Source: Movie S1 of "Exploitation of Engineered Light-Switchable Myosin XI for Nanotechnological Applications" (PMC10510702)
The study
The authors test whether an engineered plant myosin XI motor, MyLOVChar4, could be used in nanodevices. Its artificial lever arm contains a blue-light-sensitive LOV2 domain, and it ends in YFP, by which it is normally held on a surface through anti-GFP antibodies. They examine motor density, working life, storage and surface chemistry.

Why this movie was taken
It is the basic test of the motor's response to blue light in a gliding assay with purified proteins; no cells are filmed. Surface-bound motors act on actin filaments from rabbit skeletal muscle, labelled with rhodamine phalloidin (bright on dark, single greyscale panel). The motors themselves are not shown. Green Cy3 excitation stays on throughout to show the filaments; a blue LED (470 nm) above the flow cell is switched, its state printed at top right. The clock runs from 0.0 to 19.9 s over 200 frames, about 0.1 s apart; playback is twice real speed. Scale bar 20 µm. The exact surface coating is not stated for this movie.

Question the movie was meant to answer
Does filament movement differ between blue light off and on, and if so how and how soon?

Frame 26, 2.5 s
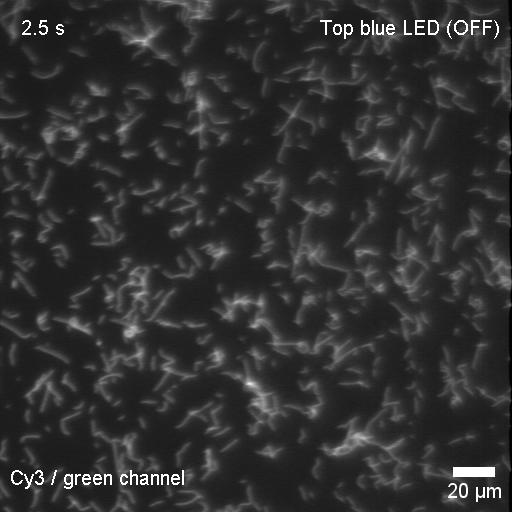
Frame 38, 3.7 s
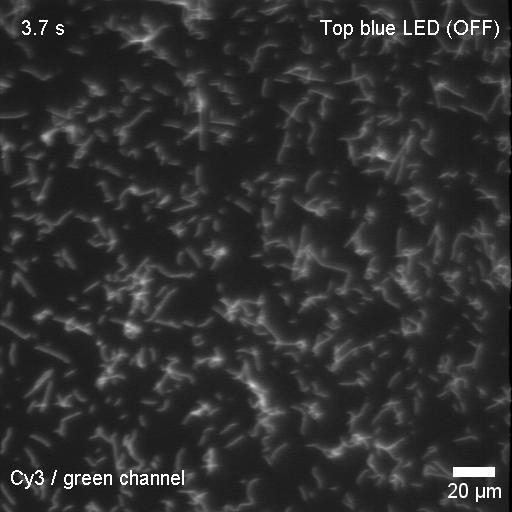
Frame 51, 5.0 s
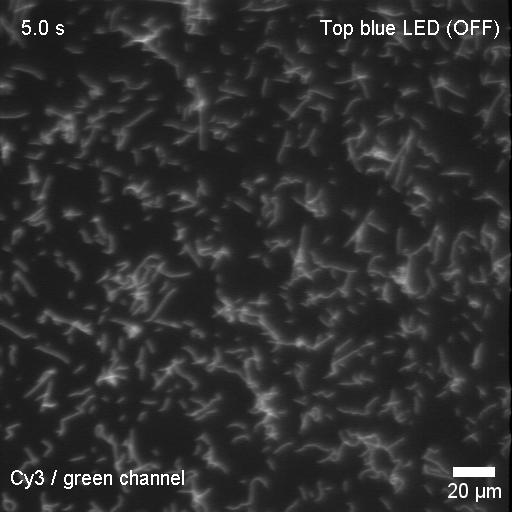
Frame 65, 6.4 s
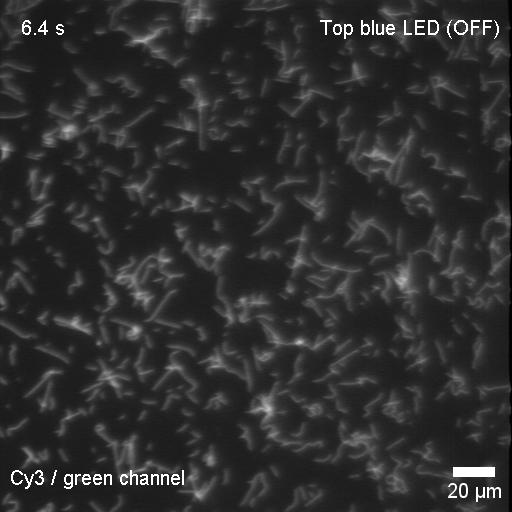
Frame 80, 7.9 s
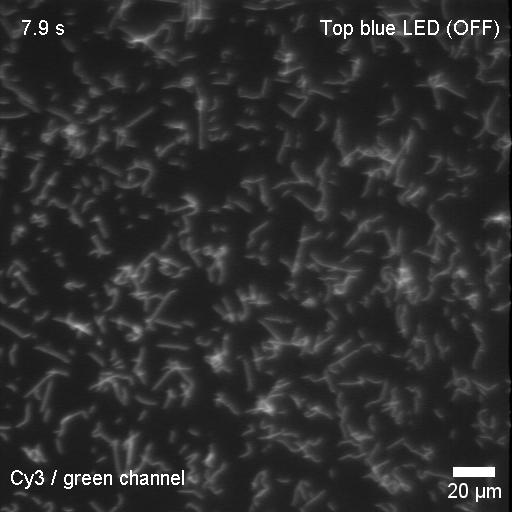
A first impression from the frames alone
Actin clumps dissolve and re-form at the same fixed sites, in dark and light. Seen in frames: the patch left of the upright pair holds compact actin at about 2.8-3.9 s, again at about 5.6-10.8 s, loosens, returns as a compact spot at about 14.2-17 s, and becomes the core of the bright streak at 18.7-19.6 s, each time at nearly the same point. The lower-centre node and the node by the diagonal filament likewise keep their positions while their shapes change. The notes treated these as separate passing overlaps or jams. Filament turnover explains why each clump comes apart, but not why the next one forms in the same place. Inference: each site probably contains something fixed, such as a stuck filament stub, an aggregate of inactive motors or a patch of dense motors, that catches passing filaments. Light did not abolish the sites, so the catching element is probably not simply a slow dark-state motor.

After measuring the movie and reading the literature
Recurring actin clumps sit on permanently stuck filaments
At all three spots where actin clumps seemed to dissolve and re-form, stuck and mostly curled actin never left, and it only looked brighter as its own parts moved and gliding filaments crossed it.

In a gliding assay, motors fixed to glass push actin filaments about. The first reader saw clumps come apart and return at three fixed places, in dark and in blue light, and proposed that something fixed there catches passing filaments.

First, what speaks against it. The clumps do not dissolve at any of the three sites. Their lowest peak values are 3.2 to 5.0 times the field mean, against a field median of 0.7. At high zoom the patch holds one compact, curled object through frames 140-176; the other sites look alike. Two or more bright episodes also occur at a third of random points, and the map of moving actin keeps almost no memory beyond about 5 s.

The places themselves are real. The picture does not drift, and a stuck object lies at 3 of 3 sites. They are not special: I count 120 stuck objects, and 117 of 136 found in the dark persist in the light. The paper plots 20-30% of filaments as not moving in both states.

Does moving actin gather at stuck filaments? On the objects, yes: 75 of 92 exceed their own surroundings, against 40+-5 by chance, and 72 of 89 without the three sites. This figure is inflated by bleaching and noise. Beside them, at 2.4-3.9 um, the excess is small: 70 of 94, median 1.11. It is clear in light (66 of 94, chance 44+-6) and not in the dark (52 of 94, chance 44+-4). Around 28 straight stuck filaments there is none in the dark (13) and some in light (20, chance 13+-3). Time and light are confounded here.

Catching needs slowing. Field-wide, apparent speed over stuck objects is 3-6% lower, while the same measure sees the light response, from 2.7 to 5.5 um/s. At the three sites it is lower in 5 of 6 measurements, up to about 19%, but these contain wriggling stuck filaments. Individual contacts were not tracked.

Movie S3 shows the on-object effect weakly and no ring excess; Movie S2 cannot test it.

Seen: stuck filaments at fixed places, changing shape, crossed by gliding ones. Untested: what pins them, since motors are not imaged. Pinned filaments that curl or beat because of defects or inactive motors are described in PMC12056559, and dead heads as obstacles in PMC6494787. The account is ordinary. The reader's 'stuck filament stub' is supported; 'dissolve' is wrong and 'catches' is not shown.

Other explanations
1. True capture of passing filaments. Needs slowing or longer dwell, and an excess in the dark. For: light-phase ring excess, 66 of 94; static bulk correlates with mobile density (Spearman 0.31, p=0.002); slower at 5 of 6 site measurements. Against: dark ring 52 of 94, near chance, and 13 of 28 for straight filaments; field-wide slowing only 3% dark (within about 1 sd) and 5-6% light (about 3 sd, residual static signal included); dark autocorrelation not longer (0.49 vs 0.54 at 1 s), light slightly longer (0.26 vs 0.14-0.18). Individual filaments were not tracked through contacts. 0.2 as a contributor.
2. Patches rich in motors hold more stuck and more moving actin. For: mobile density falls out to 18-30 px. Against: little excess around straight stuck filaments in the dark. Needs YFP imaging, not available. 0.35 as a contributor.
3. Own moving ends of pinned filaments. For: dark excess on objects sits mainly in non-straight ones (49 of 64, null 28.6+-3.8; straight 17 of 28, null 12.3+-2.9). Against: straight ones have a ring excess in light. 0.6 as a contributor.
4. Chance overlap. Rejected for the field (75 of 92, 70 of 94), not for the count of episodes at three chosen sites.
5. Drift or splice: excluded. Bleaching and noise: inflate on-object values only.

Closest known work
Nearest: PMC12056559 (opened): surface defects or inactive motors pin filaments, which then spiral, swirl or beat; it cites Bourdieu et al. 1995 (not opened). Same: pinned, curling filaments on a motor bed. Differs: simulation, one filament, no traffic. Left as new: only the small excess of moving actin beside stuck filaments in the light phase of one movie.
PMC6494787 (opened in part): non-functional heads 'act as obstacles against actin sliding' and lower the motile fraction. Same: a likely pinning cause. Differs: myosin II HMM, no map of actin around stuck filaments.
PMC5489493 (opened in part): collisions seed clusters at high actin density. Differs: ordered collective motion, not fixed sites.
PMC5524339 (abstract only): non-motile mutant myosin makes movement intermittent.
PMC9719553 (abstract only): pinned microtubules bend and break.

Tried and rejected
An earlier claim of mine, that the excess is equal in dark and light, was based on pooled pixels (1.38 and 1.31); the per-object count does not support it beyond the object itself (dark ring 52 of 94), so it is withdrawn. Long-lag recurrence of mobile density: not found. Motion energy: raised on objects but noise-inflated, not relied on. Slowing: 3-6% at most field-wide; the same measure detects the light response, 2.7 to 5.5 um/s. Searches on obstacles, trapping and hot spots found no map of moving actin around stuck filaments.

